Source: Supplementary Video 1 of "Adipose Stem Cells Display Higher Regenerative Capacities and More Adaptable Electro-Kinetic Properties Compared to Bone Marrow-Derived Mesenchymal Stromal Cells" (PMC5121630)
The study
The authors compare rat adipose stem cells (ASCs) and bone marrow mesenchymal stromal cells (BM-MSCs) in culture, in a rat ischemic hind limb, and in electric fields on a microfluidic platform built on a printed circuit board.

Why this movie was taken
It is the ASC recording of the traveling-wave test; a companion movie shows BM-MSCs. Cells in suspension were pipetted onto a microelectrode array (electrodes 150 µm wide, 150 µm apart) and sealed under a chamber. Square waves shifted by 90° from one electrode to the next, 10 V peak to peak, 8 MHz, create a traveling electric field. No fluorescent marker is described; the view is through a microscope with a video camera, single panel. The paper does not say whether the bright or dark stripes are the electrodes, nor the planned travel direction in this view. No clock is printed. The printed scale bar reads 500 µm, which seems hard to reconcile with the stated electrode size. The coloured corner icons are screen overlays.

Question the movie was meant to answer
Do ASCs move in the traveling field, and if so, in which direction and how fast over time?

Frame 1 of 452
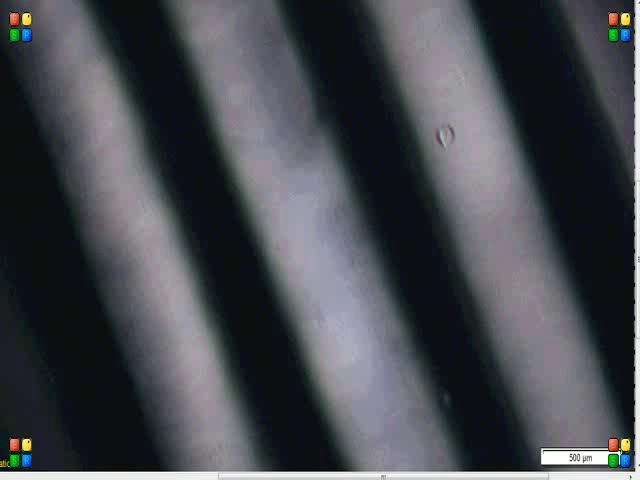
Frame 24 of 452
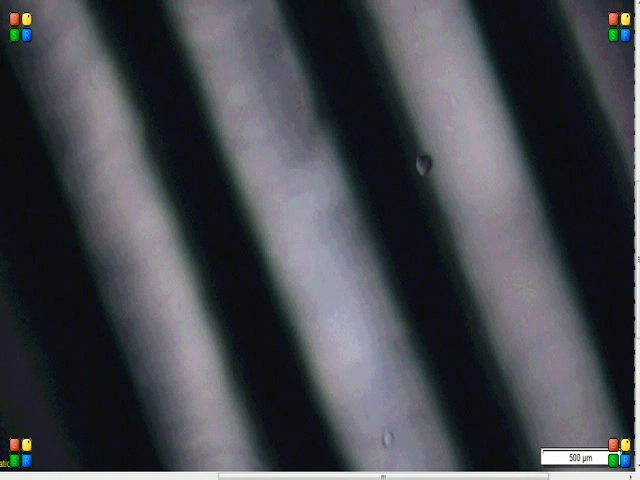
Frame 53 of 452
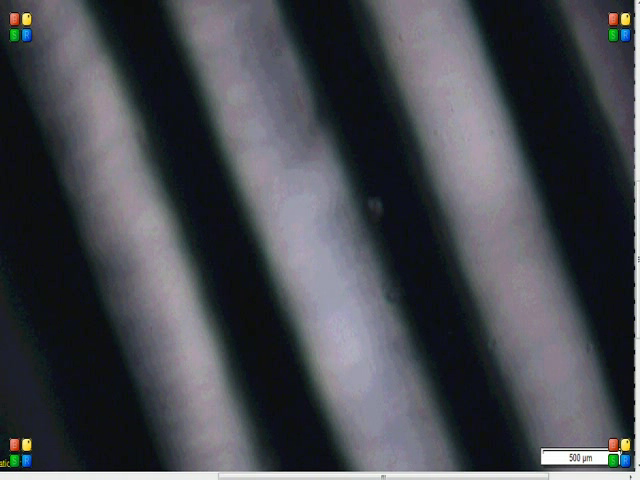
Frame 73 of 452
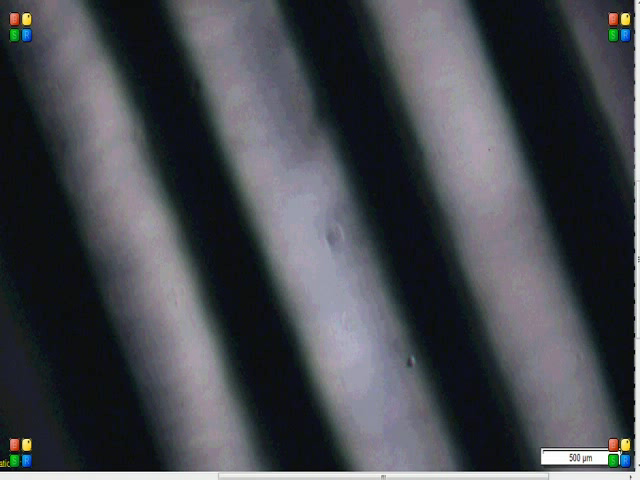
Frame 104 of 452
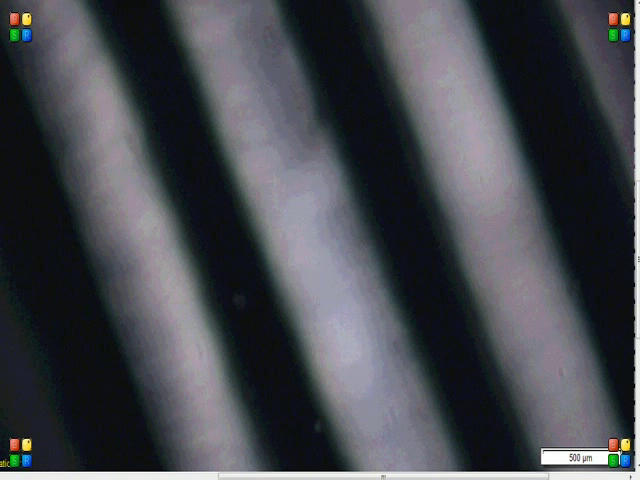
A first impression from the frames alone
Motion splits into a nearly constant along-stripe drift and a cross-stripe motion that triples in the ASC and differs between bodies. Seen: I resolved the ASC's positions along and across the stripes. The along-stripe rate stays near 1.1-1.5 µm per frame (150 µm stripe scale), while the cross-stripe rate climbs from about 2.4 to about 7. The heading therefore turns steadily toward perpendicular to the stripes. The faster second body (frames 1-24) and a tiny dot and faint streak in the third bright stripe (frames 73-104 and 1-52) share roughly the same along-stripe rate, about 1.3-1.7. Their cross-stripe rates range from about 1 to 5.5. Inference: uneven playback, or one unidirectional sheared flow, should scale both components together, and this does not. A shared residual drift along the stripes plus a separate array-linked cross-stripe drive fits better. That drive could be direct travelling-wave force or field-driven flow. The notes recorded the numbers but did not draw this out.

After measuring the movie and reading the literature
Sideways drift in this movie is picture squeeze
The stem cells seemed to drift steadily along the stripes while speeding up across them, but this movie is stored squashed sideways by about a quarter, and once that is undone the shared drift averages to nothing and all 13 other tracked bodies move within about 10 degrees of straight across the stripes.

No field-off recording or clock exists, so what drives the cells could not be tested. What could be tested is the geometry on which the two-drive argument rests.

Suspended adipose stem cells travel leftward over a tilted electrode array. The first reader split this into a nearly constant drift along the stripes and an accelerating motion across them. In stored pixels the numbers are right: the first ASC moves along the stripes at 0.78 then 0.79 px per frame, while its cross rate rises from 1.88 to 3.55.

But the picture is squeezed sideways. Overlay icons are taller than wide, the paper prints this view in wide format, and matching the stripe period of the two movies gives a stretch of 1.33, single pairs 1.29-1.39. In such a view, travel straight across these tilted stripes acquires a false along part of 0.234 times its cross speed.

The other bodies behave that way. All 13 tracks drift along the stripes in raw pixels, in step with cross speed (r=0.84). After correction 8 are positive and 5 negative, mean 0.00±0.16 px per frame. Three of the 13 lie inside the reader's frames; their corrected rates are 0.08, 0.11 and -0.10. Four different linking starts gave 10-14 tracks, all within 10° of perpendicular, and put the stretch that removes the drift at 1.31-1.36.

For the first ASC the corrected along rate falls from +0.56 to -0.52. Its apparent constancy combined a growing false part with a real, gentle turn.

Several results count against too broad a claim. ASC headings still vary with position (r=0.61). Two linking starts left negative correlations of -0.32 and -0.59. In the BM-MSC movie, whose stripes are nearly horizontal, a real along component remains: 28 of 28 centre-stripe tracks, median 0.30 px per frame, uncorrelated with cross speed. So a shared drift is possible there, and the artefact verdict covers the ASC movie only. Two small bodies named by the reader could not be tracked.

Seen and kept: cross-stripe transport, speeds differing about five-fold between bodies, and a 2.8-fold rise in one ASC. Untested: whether a direct travelling-wave force or a sheared flow causes these. Bodies filmed together differ in speed, so uneven playback is not the only cause.

The paper plots scalar velocity only. Travel along the electrode array is expected for travelling-wave dielectrophoresis, and height-dependent pumping is known. Verdict: in the ASC movie the constant shared drift, and the two-drive inference from it, come mainly from the display aspect ratio (0.90).

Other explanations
1) Real, constant shared drift plus a separate array drive (the reader's): for, raw drift 13 of 13 and a real along component in the other movie (28 of 28); against, raw along scales with cross speed (r=0.84) and averages zero after correction, and the first ASC's along rate changes sign. Probability 0.07 in the ASC movie; plausible but unproven in the BM-MSC movie. 2) One sheared or field-driven flow across the stripes, bodies at different heights: fits common direction and different speeds; no height or flow measurement; 0.45 as main cause of cross motion (inference). 3) Direct travelling-wave force: also perpendicular to the electrodes; no field-off test; 0.45 (inference). 4) Uneven playback alone: simultaneous bodies differ (f13-37 3.59 versus 2.0-2.4 px per frame for the main cell), so 0.05 as the only cause, though it may add to the speed-up. 5) Stage drift: 0.00 px, excluded.

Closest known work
PMC5121630 (source, opened): same cells and movie, scalar speed only. Nearest other: PMC7143223 (opened passages): in travelling-wave dielectrophoresis a particle translates along the electrode array, with force nearly constant on a plane far enough away and varying closer; same array-directed motion, different cells, no aspect issue. PMC6794323 (opened passages): travelling-wave electroosmotic pumping with velocity varying with height; supports the flow rival, different chip and liquid. PMC7281274 (opened): only reference matches. PMC12029641 (abstract only): dielectrophoresis of BM and adipose MSCs. What is left as new: only the correction that this video's aspect ratio creates the along-stripe drift.

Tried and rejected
Whole-clip background gave many false along-stripe edge tracks; replaced by a rolling background with a cross-rate cut-off, which also excludes any body moving purely along a stripe, a limit of the test. The first position regression was spoilt by one mislinked window at -128° and repeated. The linker's starting guess might have favoured the answer, so three other guesses were run: the zero mean held, the zero correlation did not always. Other stretches: k=1.28 mean along 0.05 (windows), k=1.4 -0.08 (tracks). Searches found no report of this drift. Time calibration was impossible.

